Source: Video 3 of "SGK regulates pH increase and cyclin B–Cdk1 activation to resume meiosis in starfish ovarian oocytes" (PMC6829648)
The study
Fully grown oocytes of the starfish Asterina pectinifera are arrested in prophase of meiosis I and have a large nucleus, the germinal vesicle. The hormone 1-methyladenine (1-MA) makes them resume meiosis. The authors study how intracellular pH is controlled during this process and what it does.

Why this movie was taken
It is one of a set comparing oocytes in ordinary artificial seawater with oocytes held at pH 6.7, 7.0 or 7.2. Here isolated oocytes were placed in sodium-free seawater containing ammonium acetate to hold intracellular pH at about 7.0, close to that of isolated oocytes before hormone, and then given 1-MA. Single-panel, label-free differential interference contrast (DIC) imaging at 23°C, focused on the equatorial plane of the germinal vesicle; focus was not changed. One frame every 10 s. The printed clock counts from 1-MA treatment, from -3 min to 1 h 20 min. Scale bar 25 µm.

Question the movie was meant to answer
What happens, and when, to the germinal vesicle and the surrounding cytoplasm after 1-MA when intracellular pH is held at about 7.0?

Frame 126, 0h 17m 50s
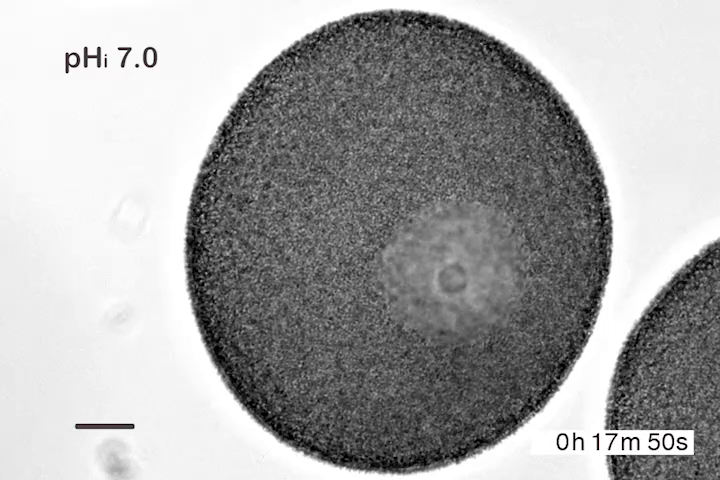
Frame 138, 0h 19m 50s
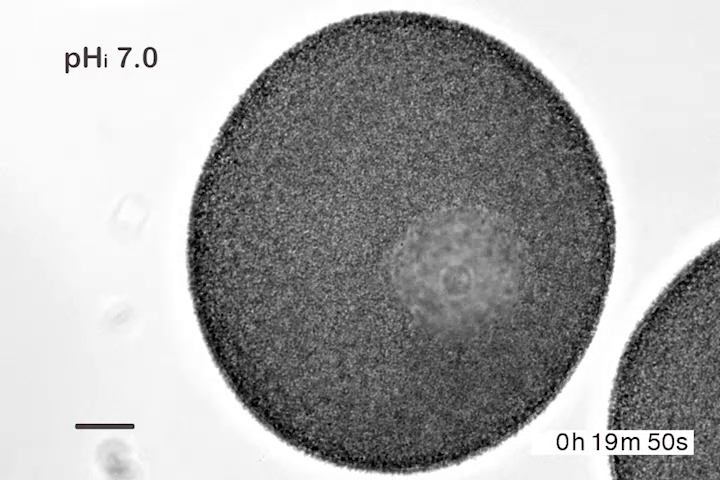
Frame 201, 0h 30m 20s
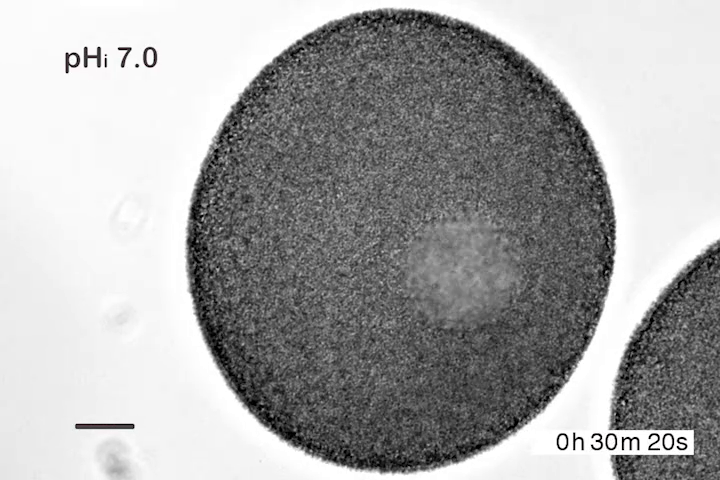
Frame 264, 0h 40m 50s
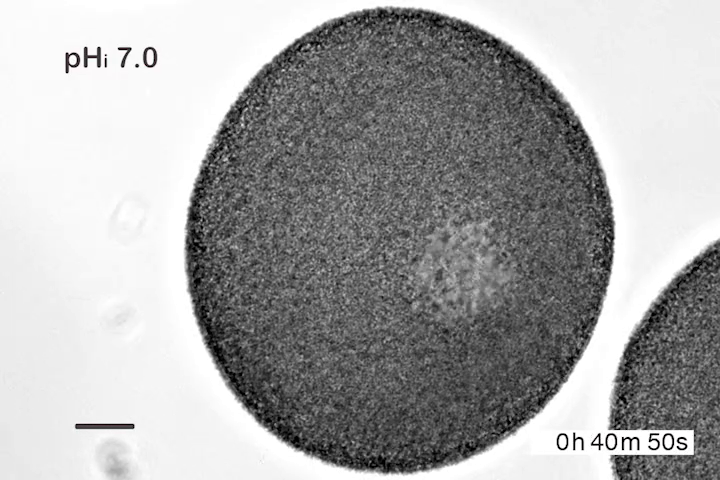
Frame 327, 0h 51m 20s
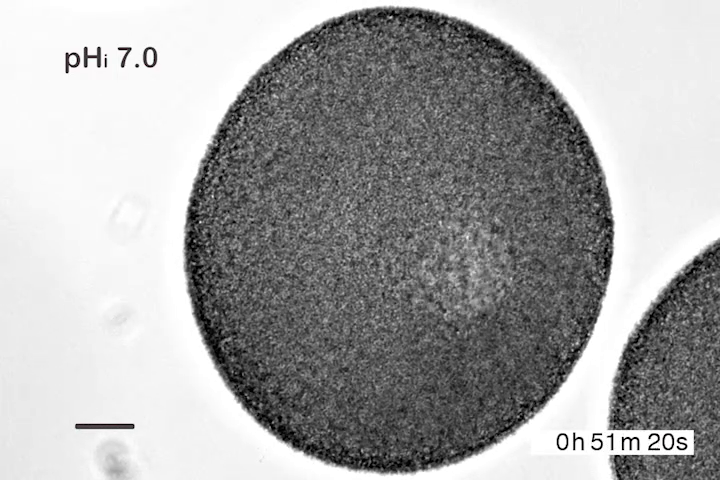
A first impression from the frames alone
After a stall of about 10 min, granules appear throughout the nuclear remnant as a patchwork instead of by renewed edge invasion. Seen in frames: granules press inward from the margin until about 22 min. The border then nearly stops, and the remnant is fairly even at 27-32 min. A few dark specks show inside by about 34 min, and by 37-40 min clear pockets and dark granular strands fill the region while its width barely changes. Simple diffusion from the edge should give a smooth inward front and no pause. Inference: the remnant behaves like a material with a mesh size that first excludes granules, then loosens or fractures throughout its volume. A persistent actin network whose disassembly is slowed at low pH, or a nuclear protein gel or condensate that fragments, would both fit. A thinning lens overlain by granules is the main optical alternative. If the volume-wide loosening is real, mixing is gated by a timed material transition that is separate from envelope loss.

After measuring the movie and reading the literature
Yolk grains pause before filling the old nucleus
In one starfish oocyte held at pH 7.0, granules pressing into the space left by the broken-down nucleus nearly stop for about nine minutes and then appear across the viewed slice almost together, but whether the clear region loosens throughout or only thins above and below the slice is untested.

Untested, first: nothing here images depth, actin or permeability during the key minutes, so the mechanism is open, and each condition is one oocyte.

When a starfish oocyte resumes meiosis its giant nucleus opens and cytoplasmic granules move into the clear space. At pH 7.0 the granule border moves in at 1.3-1.7 µm/min until 22 min after hormone, then at about 0.18 µm/min until 31 min, whatever threshold is used. Interior texture stays flat and local inward flow drops to near zero. Texture then rises across the inner 15 µm almost together, and mid-scale contrast doubles. The observation holds, with one correction: the edge also restarts at 31-35 min, so the patchy fill accompanies edge entry rather than replacing it.

The pause occurs in 3 of 3 clamped oocytes (pH 6.7, 7.0, 7.2) and 0 of 1 in ordinary seawater, where granules advance outside-in without stopping. It ends in a near-simultaneous fill in 2 of 3; at pH 6.7 it does not end within 80 min. Its length is longer at lower pH, but all clamped oocytes share a sodium-free ammonium acetate medium, and the pH 7.2 oocyte pauses although its pH matches seawater oocytes. The medium may therefore contribute.

Does the remnant loosen throughout? Three results favour closure in depth. At 90% texture recovery the remnant keeps 88% of its extra brightness, against 59% at pH 7.2 and 45% in seawater. Blurred structure precedes sharp granules by about 6.6 min. The paper's Z-stack of this oocyte, much later, shows a smooth clear patch in the last slice. A focus slip at pH 6.7 also raised texture everywhere at once. Against this, the pH 7.2 oocyte fills just as simultaneously while losing more brightness and without the clean blurred-to-sharp order; the Z-stack slice is defocused; and the core shows no inward flow at 31-36 min. I put depth closure at about 50% and volume-wide loosening at about 30%. No sudden melting was seen in lag correlations. Kinase activity is level through this period, so its fall is unlikely to end the pause.

The nearest paper is the source itself, which reports slow entry, a stall at pH 6.7 and completion with a trace at 7.0, and suggests envelope fragments or pH-sensitive actin disassembly. The pause and resumption at 7.0 and 7.2 are not mentioned in what I read, nor found by search. This is a milder case of a known stall. Z-stacks at 28-42 min would decide.

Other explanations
1. Volume-wide loosening or fracture of a gel (first reader), about 30%. For: weak onset-radius order in 2 of 2 oocytes that resumed, no measurable inward flow in the core at 31-36 min, doubled mid-scale contrast, pH 7.2 pattern. Against: retained brightness, blurred-to-sharp order, S4 patch, all in one oocyte. Not excluded.
2. Residual envelope fragments collected at the shrunken rim as the barrier (extends the authors' suggestion for pH 6.7), about 10%. For: the border advances about 10 µm then stops. Against: breakdown looks normal at every pH in Fig. S3; no marker here.
3. Plain inward diffusion without a gate, about 5%. Against: speed falls about sevenfold (1.29 to 0.18) and later rises.
4. Stage focus drift or display artefact, about 5%. Against: steady edge sharpness. Remnant-only drift in depth belongs to the best reading.
5. Fall in cyclin B-Cdk1 activity ending the pause: unlikely, since population kinase activity is level at 20-50 min at pH 7.0 (Fig. S2); not measured in this cell.

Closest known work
PMC6829648 (source, opened): nearest. Same oocytes, pH-dependent slowing, stall at 6.7. Left as new: the earlier pause at 7.0 and 7.2, its resumption, and the near-simultaneous patchy fill.
PMC5788506 (opened, keyword passages): disassembly-driven contracting actin network in the same region; no granule exclusion or pH in the passages seen.
PMC7028370 (opened, keywords): actin shell ruptures the envelope, 'rapid and complete mixing' in general; here large-granule entry is slow and two-phase.
PMC7158055 (review, opened, keywords): intermixing needs actin; no granule kinetics seen.
PMC6080919 and PMC10000582: search openings only; actin patches on chromosomes, and seawater pH effects on cortical actin.

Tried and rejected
Global-threshold area failed in the main movie (uneven cytoplasm); replaced by ring profiles. Lag correlation for a solid-to-fluid change: no step at the end of the stall (0.83 drifting to 0.69), which gives no support to a sudden melting. First flow calculation gave no output; repeated with a synthetic control, though the control is weak inside 10 µm. Band timing at pH 6.7 unusable because of refocusing. My earlier draft called the 6.7 stall and the graded pH effect without measuring 6.7 speed or naming the medium confound; both corrected.

